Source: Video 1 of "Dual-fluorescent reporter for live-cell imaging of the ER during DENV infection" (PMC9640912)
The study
The authors build a plasmid-based reporter, FlavER, meant to report flavivirus infection and show the endoplasmic reticulum (ER) in the same living cell. It is one fusion protein anchored in the ER membrane: on the cytoplasmic side, GFP with a nuclear localization signal and a viral protease cleavage site; on the lumenal side, mCherry with an ER retention signal (KDEL). Cutting at the site is designed to free the GFP part from the ER.

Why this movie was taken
It tests the reporter over time in infected cells; a separate movie shows uninfected cells. Human U2OS cells stably expressing FlavER were given dengue virus serotype 2 (MOI 10). Three panels show the same field: left, "Rep", infection reporter (GFP, shown in magenta); middle, "ER", ER marker (mCherry, shown in green); right, merge (overlap looks white). Widefield fluorescence, one image every 20 min for 20 h; the printed clock (h:min) runs from 4:00 to 24:00, counted from infection. No scale bar is visible in the frames supplied.

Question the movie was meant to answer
Do the distribution and brightness of the reporter and ER signals change in individual cells after infection, and if so, when?

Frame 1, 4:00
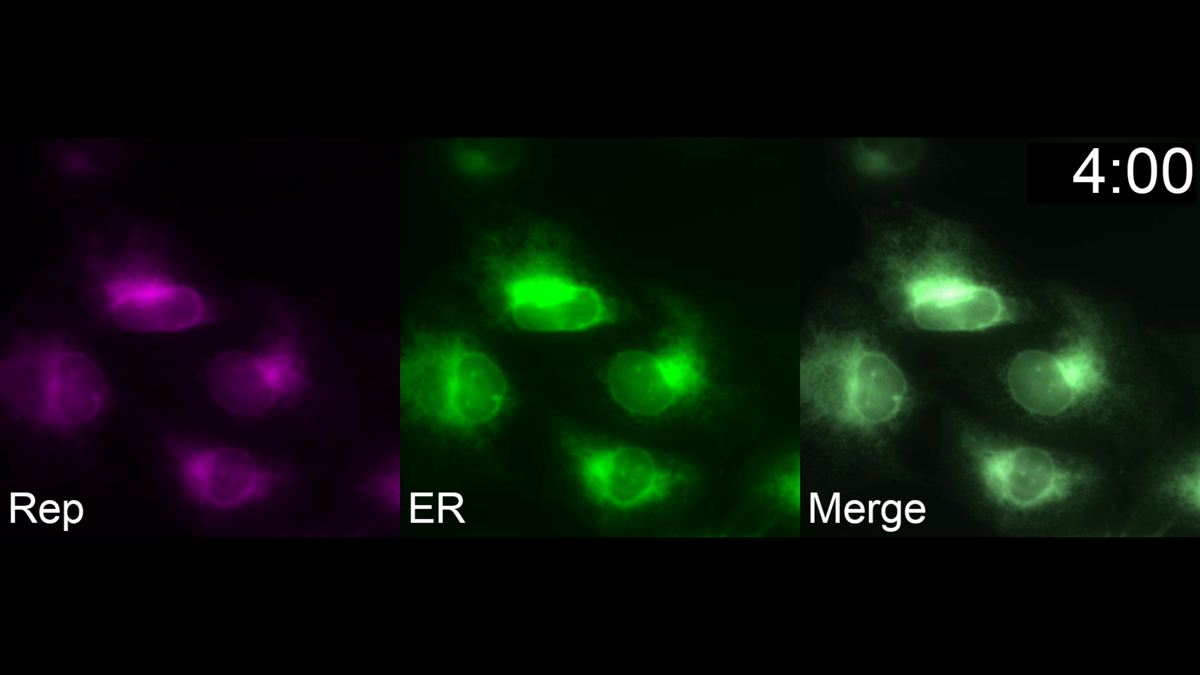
These human U2OS cells carry FlavER in the ER membrane, a network continuous with the nuclear envelope, where membrane and secreted proteins are made. Dengue virus depends on this same membrane. In other work, its RNA genome is translated there into one polyprotein, cut partly by the viral NS2B-NS3 protease, and replication then proceeds in ER-derived invaginations. FlavER offers that protease an extra cytoplasmic target: a cut should free GFP to enter the nucleus through its localization signal, while mCherry stays with the ER. The experiment therefore asks when each cell's protease becomes active enough to separate the two signals, and whether the ER reorganizes.

At 4 h the reporter appears mostly intact. GFP and mCherry share the nuclear rim, a dense ER mass beside each nucleus and a fine peripheral network, as expected of one tethered protein. The lopsided ER mass probably reflects ordinary cell polarity, and the differing brightness between cells probably reflects expression level. Both signals also lie over the nuclei; because lumenal mCherry does too, much of this is probably ER above and below the nucleus in widefield, so slight early cleavage cannot be excluded. Viral protein is probably still scarce, and nothing here shows which cells are infected.

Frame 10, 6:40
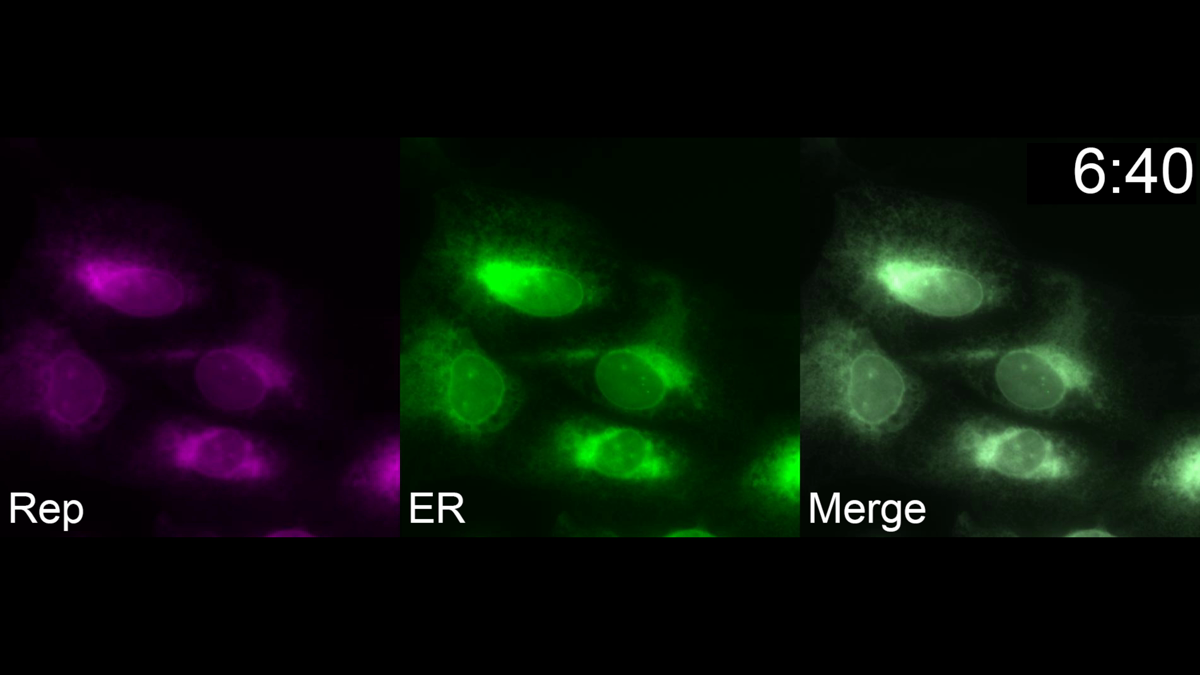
The cells are rearranging their ER, while FlavER gives no clear sign of viral cleavage. In the central cell, the compact ER mass beside the nucleus loosens and spreads along the nuclear edge. From about 5:40 a thin ER-containing strand reaches toward the neighbouring cell, and it is still there at 6:40. In the uppermost cell, the dense ER shifts from the nucleus's long side to one end; in the cell the strand points to, the bright ER band beside the nucleus fades into a more even surround.

GFP follows mCherry through these changes, and no nucleus clearly gains GFP relative to mCherry, so most reporter is probably still tethered. Either protease is still scarce or its cleavage is below detection. The remodelling probably reflects cell movement and shape change, with motors and growing microtubules drawing ER tubules outward, as known from other cells. An early viral contribution cannot be excluded, but nothing here requires one.

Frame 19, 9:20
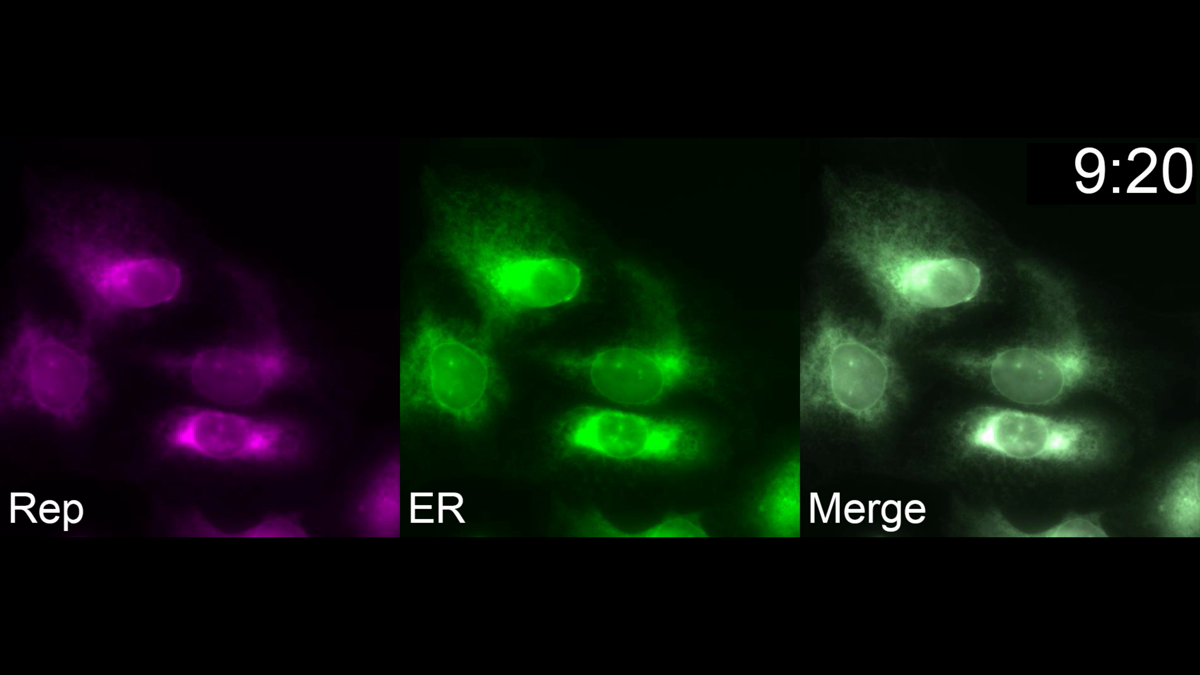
The lower cell is concentrating its ER around the nucleus, and FlavER still appears mostly uncut. From about 8:20 its ER brightens into two dense caps at the nuclear ends. GFP and mCherry rise together, which suggests more intact fusion protein or a thicker, more compact cell; cleavage would instead move GFP into the nucleus without mCherry. Virus-induced ER reorganization is possible, but this cell's infection status is unknown.

The uppermost cell looks like a migrating cell: its ER network fans out on one side, while the small ER-containing tail behind the nucleus disappears between 8:40 and 9:20. Over that step the nucleus becomes shorter and rounder, probably as tension on it relaxes or it turns. Both signals over this nucleus rise until about 8:20 and then slip back together, as expected of ER moving over and off it. The central cell's strand shortens and fades, so it was a transient extension, while ER gathers at the opposite end of its nucleus and a broad ER fan reaches toward the uppermost cell. These changes fit ordinary motility.

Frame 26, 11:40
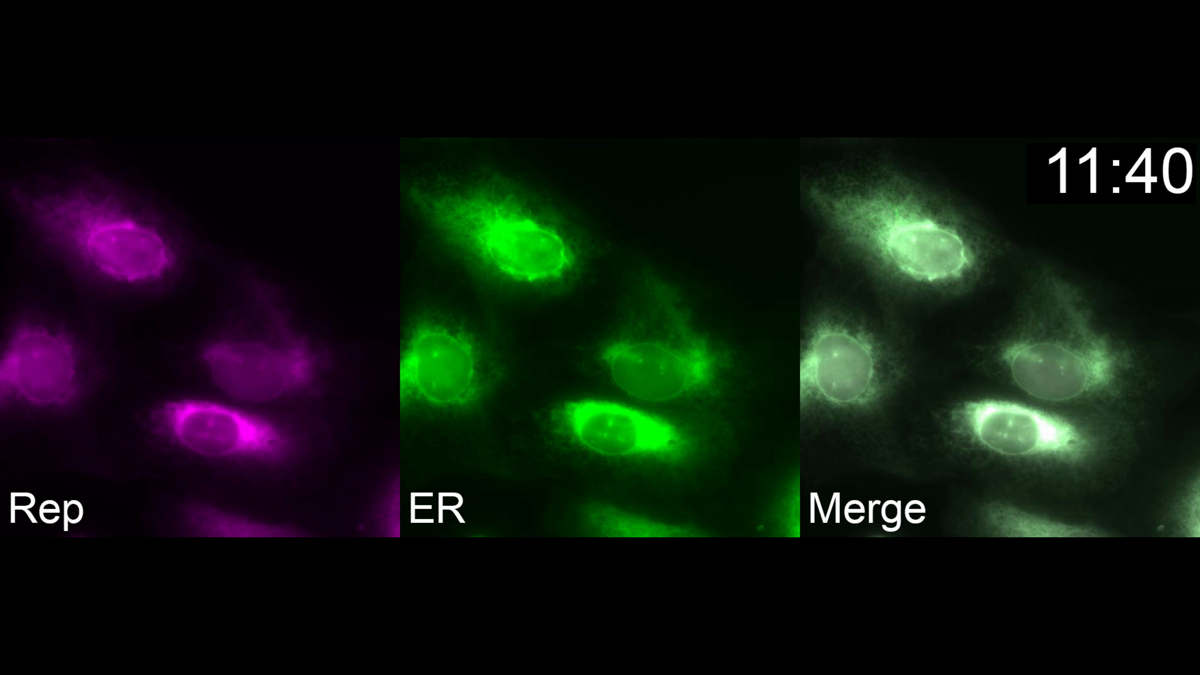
The central cell, and more weakly the left cell, now give the first hint that FlavER is being cut. From about 10:40 the central nucleus gains GFP relative to mCherry; by 11:40 its GFP-to-mCherry ratio, compared with the cell's own ER, is almost a fifth above its early level, and the left nucleus is about a tenth above. Overlying ER would add both signals equally, so a little freed GFP is probably entering these nuclei. The nuclear rim still carries GFP, so most reporter remains tethered.

The uppermost cell shifts by only a few percent, too little to count. It is redistributing ER around its nucleus as the nucleus moves toward the side where the ER network fans out. From about 10:40 ER spreads from one nuclear end along the other sides, and by 11:40 it surrounds the nucleus with thickened patches. Nuclear movement and cytoskeletal pulling probably explain much of this. Dengue also remodels perinuclear ER in other work, but these patches cannot be identified as viral.

The lower cell's two ER caps join into a nearly continuous collar, with its nucleus dimmer in both signals, which argues against much released GFP. The central cell's strand has retracted, and the left cell's ER draws closer to its nucleus.

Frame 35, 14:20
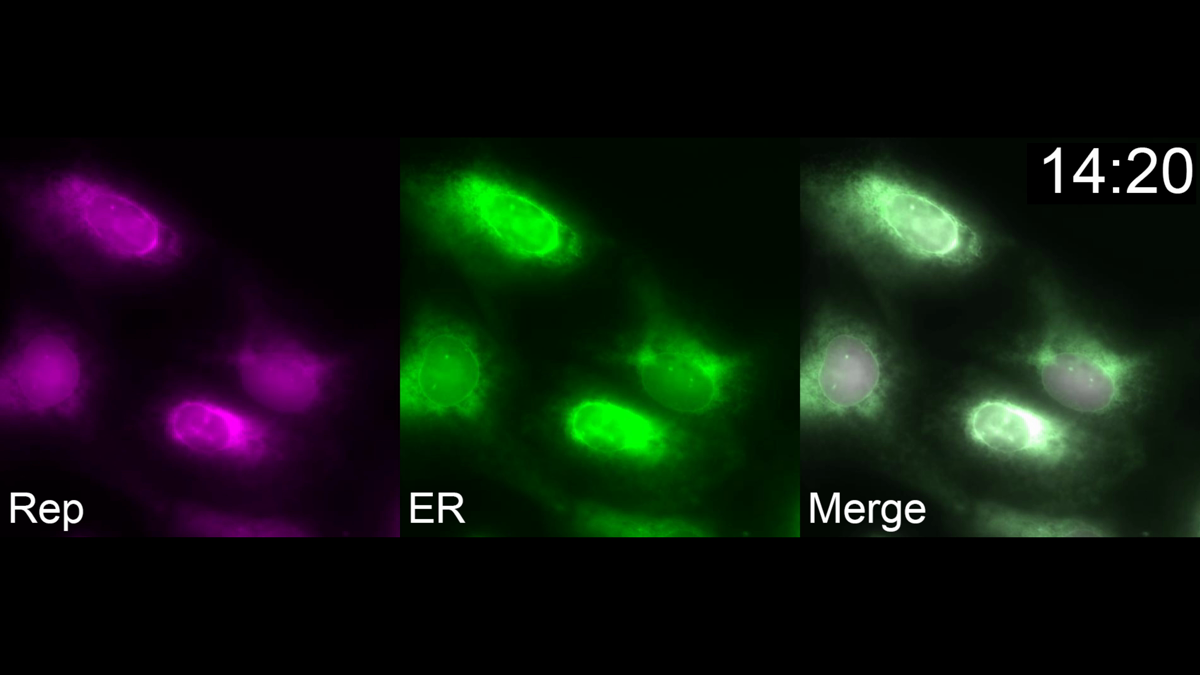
The left and central cells turn their earlier hint into convincing FlavER cleavage: their nuclei gain GFP relative to mCherry, while the surrounding ER becomes relatively mCherry-rich. The nuclear lead, measured against each cell's own ER, passes a quarter above its early level at about 12:40 in the central cell and 13:20 in the left, and is about half above it in both by 14:20. In the left cell, GFP fills the nucleus smoothly and its rim is lost, yet mCherry still outlines the nuclear envelope, so overlying ER alone cannot explain the change. Viral protease has probably accumulated enough to free GFP for nuclear import. Import usually takes minutes, so the gradual rise probably reflects the pace of cleavage. In the separate movie of uninfected cells, the well-seen cell shows no such rise over the same 20 hours, which argues against cleavage by host proteases alone.

The uppermost and lower cells keep GFP and mCherry together on the nuclear rim and dense ER, with a nuclear lead under a tenth. They may be uninfected, lagging, or masking some cleavage with abundant intact reporter. The uppermost cell's nucleus elongates as its ER fan shortens and ER tubules appear at the opposite end, probably through motility.

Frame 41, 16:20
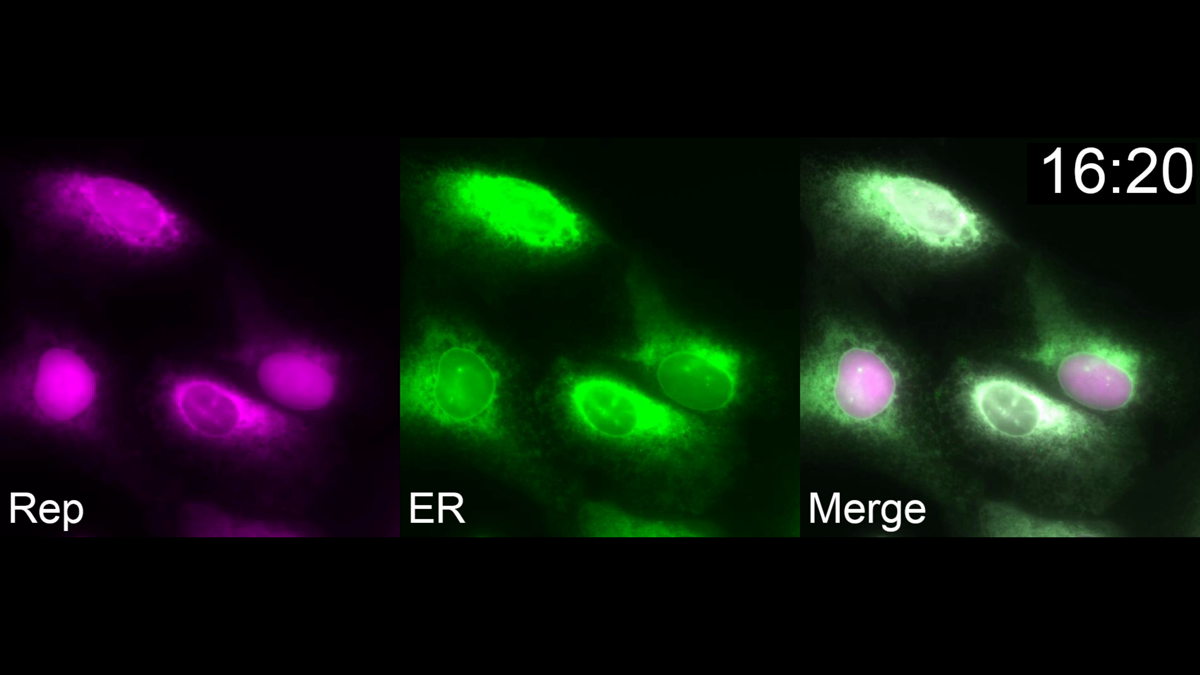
Cleavage of FlavER is advancing in the left and central cells, turning the earlier shift into a clear separation of the two halves. By 16:20 their nuclear GFP-to-mCherry ratio, against their own ER, is more than two and a half times its early level, rising fastest after about 15:00, while the ER around them loses GFP relative to mCherry. mCherry does not rise in parallel over the nucleus and still marks the ER and nuclear envelope, so sharper focus cannot explain the gain. Viral protease is probably cutting both existing and newly made reporter, with freed GFP accumulating in the nucleus. The central cell keeps its ER fan toward the uppermost cell; the GFP-to-mCherry ratio there falls by about a fifth, so intact reporter is being depleted but not gone.

The uppermost cell spreads ER around its nucleus, and here too GFP begins to lead over the nucleus, by about a quarter to a third. mCherry saturates the display over this nucleus near 16:00, so the exact start is uncertain.

The lower cell shows the opposite state. Its dense ER loosens outward, exposing a nucleus darker than its rim in both signals and crossed by thin lines, probably nuclear-envelope folds. This contrast within one field argues against a shared culture or imaging effect.

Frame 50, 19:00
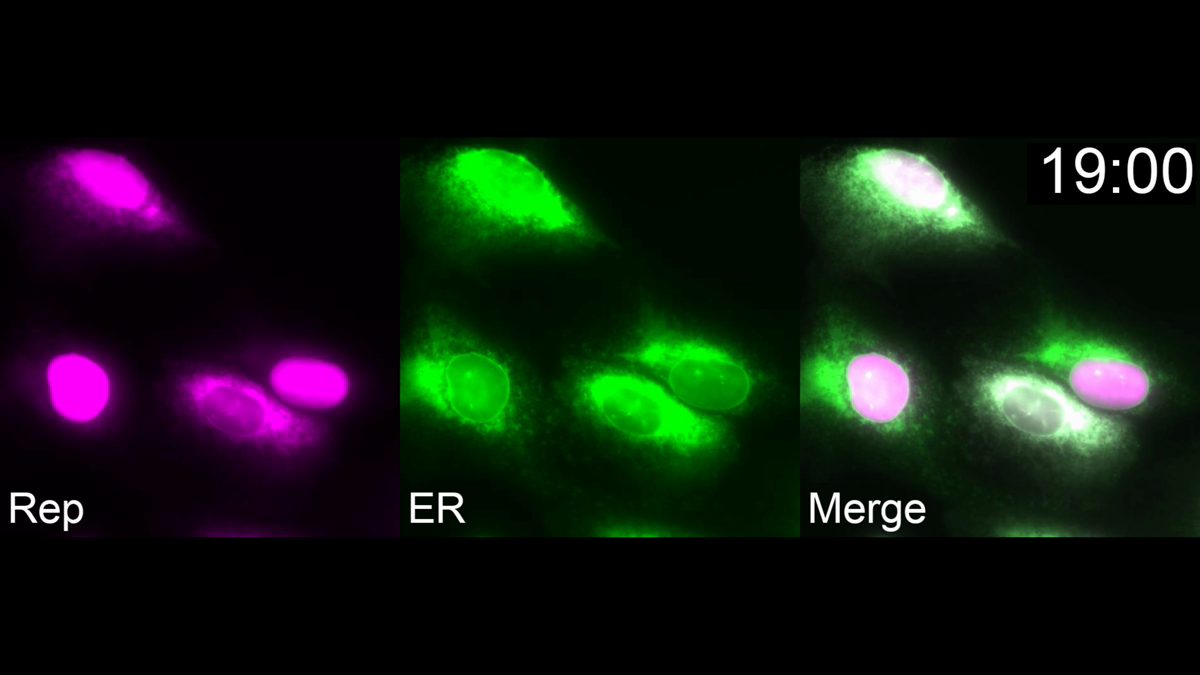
The uppermost cell has joined the cells cleaving FlavER, about three hours behind the left and central cells. Its nuclear GFP lead, small at 16:20, grows steadily to about twice its early level by 19:00, and GFP fills the nucleus to display saturation from about 18:20, while mCherry remains strong in the surrounding ER. This supports the idea that it was lagging rather than uninfected, probably because viral entry or replication began later or because its abundant reporter masked early cutting. A compact patch beside this nucleus stays bright for both halves, so intact reporter probably persists there; whether the patch is virus-modified ER cannot be told.

In the left and central cells, freed GFP keeps accumulating until the nuclei saturate the display, at about 16:40 and 17:40, hiding any plateau, and little GFP remains over their ER. The central cell withdraws its ER fan, where the GFP-to-mCherry ratio falls by half, and packs mCherry-rich ER against one side of its nucleus, by retraction or viral remodelling.

The lower cell still keeps most reporter joined, its nucleus dimmer than its ER. By 19:00, however, GFP over this nucleus leads mCherry by about a quarter compared with its early state, with a step at the nuclear edge, so it too may be starting cleavage.

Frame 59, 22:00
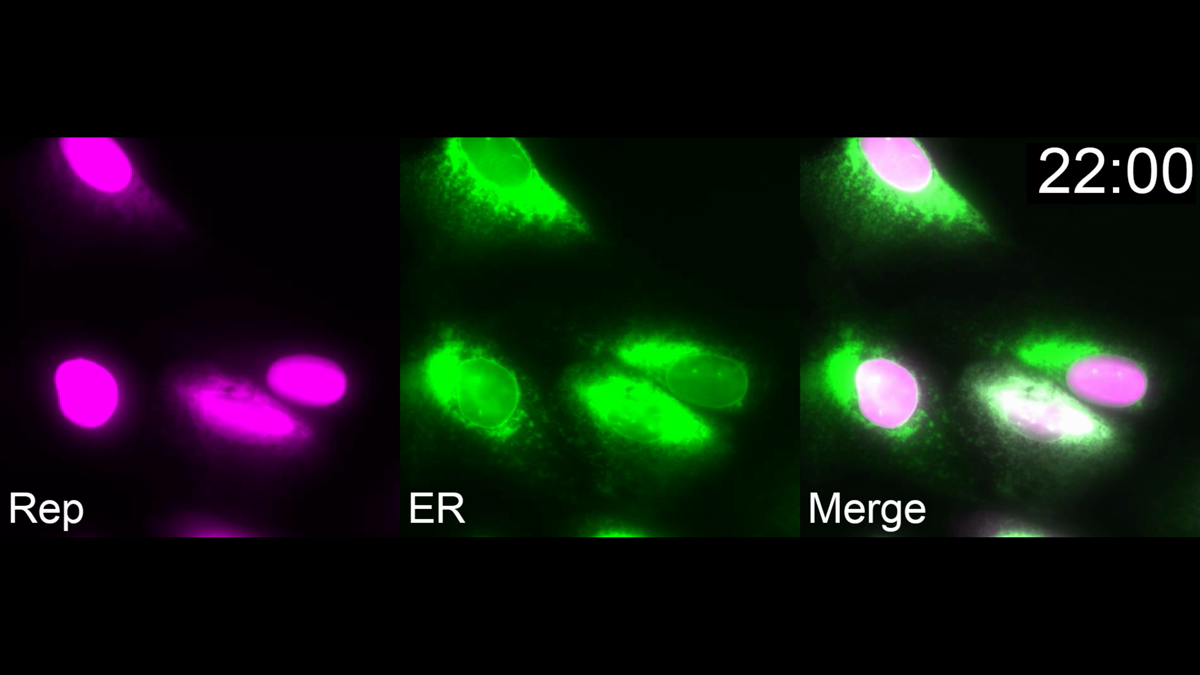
The uppermost cell has now gone through the same conversion as the left and central cells, cleaving most of its visible FlavER. Between 19:00 and 22:00 GFP over its ER falls by about a quarter, and more steeply in the patch beside the nucleus that had kept both halves, while its nucleus stays saturated. mCherry stays strong in that ER, so the loss reflects separation of the halves rather than loss of the membrane or whole reporter. The delay therefore shifted the timing, not the outcome.

The lower cell is now cleaving too, some six to seven hours behind the left and central cells. GFP clearly leads over its nucleus by 20:00, and between 19:00 and 22:00 nuclear GFP rises by about half, reaching display saturation, while mCherry over the same nucleus rises by only about a seventh. Dense mCherry-rich ER closes over the nucleus during this time, so compaction explains some of the brightening but not the GFP excess. Small gaps, dark in both signals, appear beside it from about 20:00, perhaps vacuoles or other organelles excluding ER.

The left and central cells keep GFP in the nucleus while their ER packs more tightly to one side. In other work, Zika and dengue viruses concentrate host ER into perinuclear compartments (PMC10754076), but cell polarity could also explain this.

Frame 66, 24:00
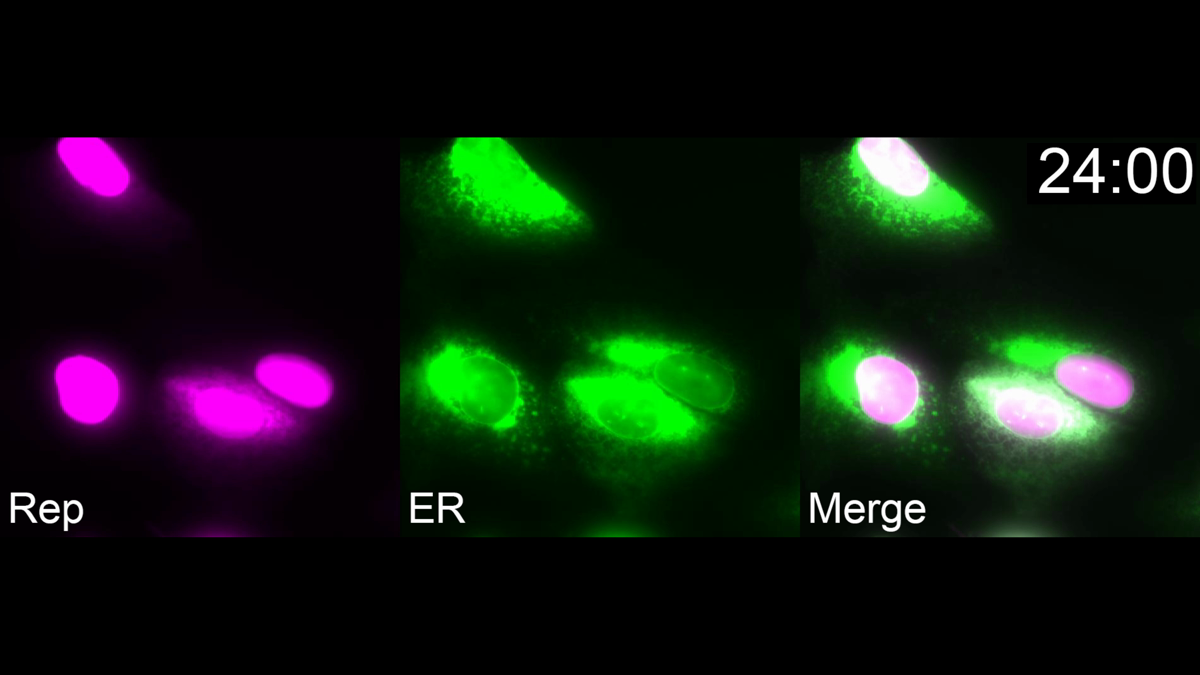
The lower cell continues cleaving FlavER and now shows the separation plainly. GFP stands out as a compact nuclear shape, clearest by 23:20, and dims in the surrounding ER, while mCherry stays strong in that ER and increasingly outlines a nucleus dimmer than its surroundings. The ER is thus uncovering the nucleus while GFP stays high there, so overlying ER cannot account for the nuclear GFP. Appreciable GFP remains over this ER, so conversion is incomplete; because the nucleus already saturates the display, any further rise is hidden. The cell was late, probably because its viral protease accumulated later or abundant intact reporter masked early cutting.

The uppermost cell loses more of its remaining ER GFP, by almost a third since 22:00, while mCherry-rich ER spreads over its nucleus. The left and central cells stay converted. All four well-seen cells thus move toward the same state at different times, as expected of infection progressing cell by cell. The uninfected cells in the separate movie keep both halves together on the ER and nuclear rim through 24:00, so time in culture and imaging alone do not produce this separation.

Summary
FlavER spans the ER membrane, so a cut on its cytoplasmic side should release GFP for nuclear import while mCherry stays in the lumen. In this movie, four well-seen cells each go from joined toward separated halves. From 4:00 to about 10:00, GFP and mCherry share the nuclear rim, dense perinuclear ER and peripheral network, even as the cells move and reshape that ER. The central and left cells begin separating the halves at about 10:40 to 11:40, clearly by 12:40 to 13:20. The uppermost cell follows about three hours later, clearly from 16:00 to 17:00, and has lost much ER-associated GFP by 22:00. The lower cell follows six to seven hours after the first two, clearly by 20:00, and is still incomplete at 24:00. Nuclear GFP keeps rising until it saturates the display while mCherry stays in the ER, so released GFP probably accumulates as new reporter is made and cut. The likely cause is NS2B-NS3 protease, which in other work is made at the ER as viral polyprotein. A related Zika reporter first showed nuclear GFP at 8 to 9.5 h after infection and none in mock-infected cells (PMC5850402), a similar timescale. Entry, replication and reporter abundance could all affect each cell's timing.

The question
Yes: both signals change, cell by cell. GFP moves from ER to nucleus and brightens strongly: compare 4:00 and 9:20 with 14:20 (left and central cells), 19:00 (uppermost) and 22:00 to 24:00 (lower). mCherry stays in the ER, which becomes compact and brighter beside several nuclei, but this is gradual, varies between cells and overlaps with motility, so its onset cannot be dated. The separate movie of uninfected cells helps: over the same 20 hours its well-seen cell shows no nuclear gain of GFP over mCherry beyond a few percent, so relocation is specific to the infected culture. Overall mCherry signal rises by roughly half in both fields, so brightening of the ER marker alone is not a sign of infection. The movie answers clearly for reporter relocation and its timing, but only partly for infection. No viral marker identifies infected cells, four cells are few, and display saturation prevents measuring late brightness. Onset of detectable cleavage is also not onset of infection.

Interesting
1. The two cells with dimmer GFP before conversion (9:20) separate the halves first; the brighter uppermost and lower cells lag by about three and six to seven hours. Abundant substrate may mask or dilute early cleavage. Low confidence with four cells; test by relating starting intensity to onset in many cells, with an independent viral marker.

2. In the left and central cells, the fine peripheral ER network gives way to dense mCherry masses beside the nucleus, with scattered puncta around the left cell from about 16:00. In other work, Zika virus gathers host ER into perinuclear replication compartments, forming rapidly from about 16 h, and dengue does similarly (PMC10754076). ER-phagy, fragmentation or retraction are alternatives. The change is fairly clear, its cause uncertain, and blur in the late uninfected images weakens that comparison; test with NS3 or double-stranded RNA staining, lysosome markers and electron microscopy.

3. Small bright mCherry spots and lines lie over several nuclei, before and after cleavage, and similar ones lie over uninfected nuclei in the separate movie. They may be nuclear-envelope folds or ER-lined invaginations, and do not require infection. Good confidence that they are independent of infection, moderate on identity; test with confocal sections and lamin staining.

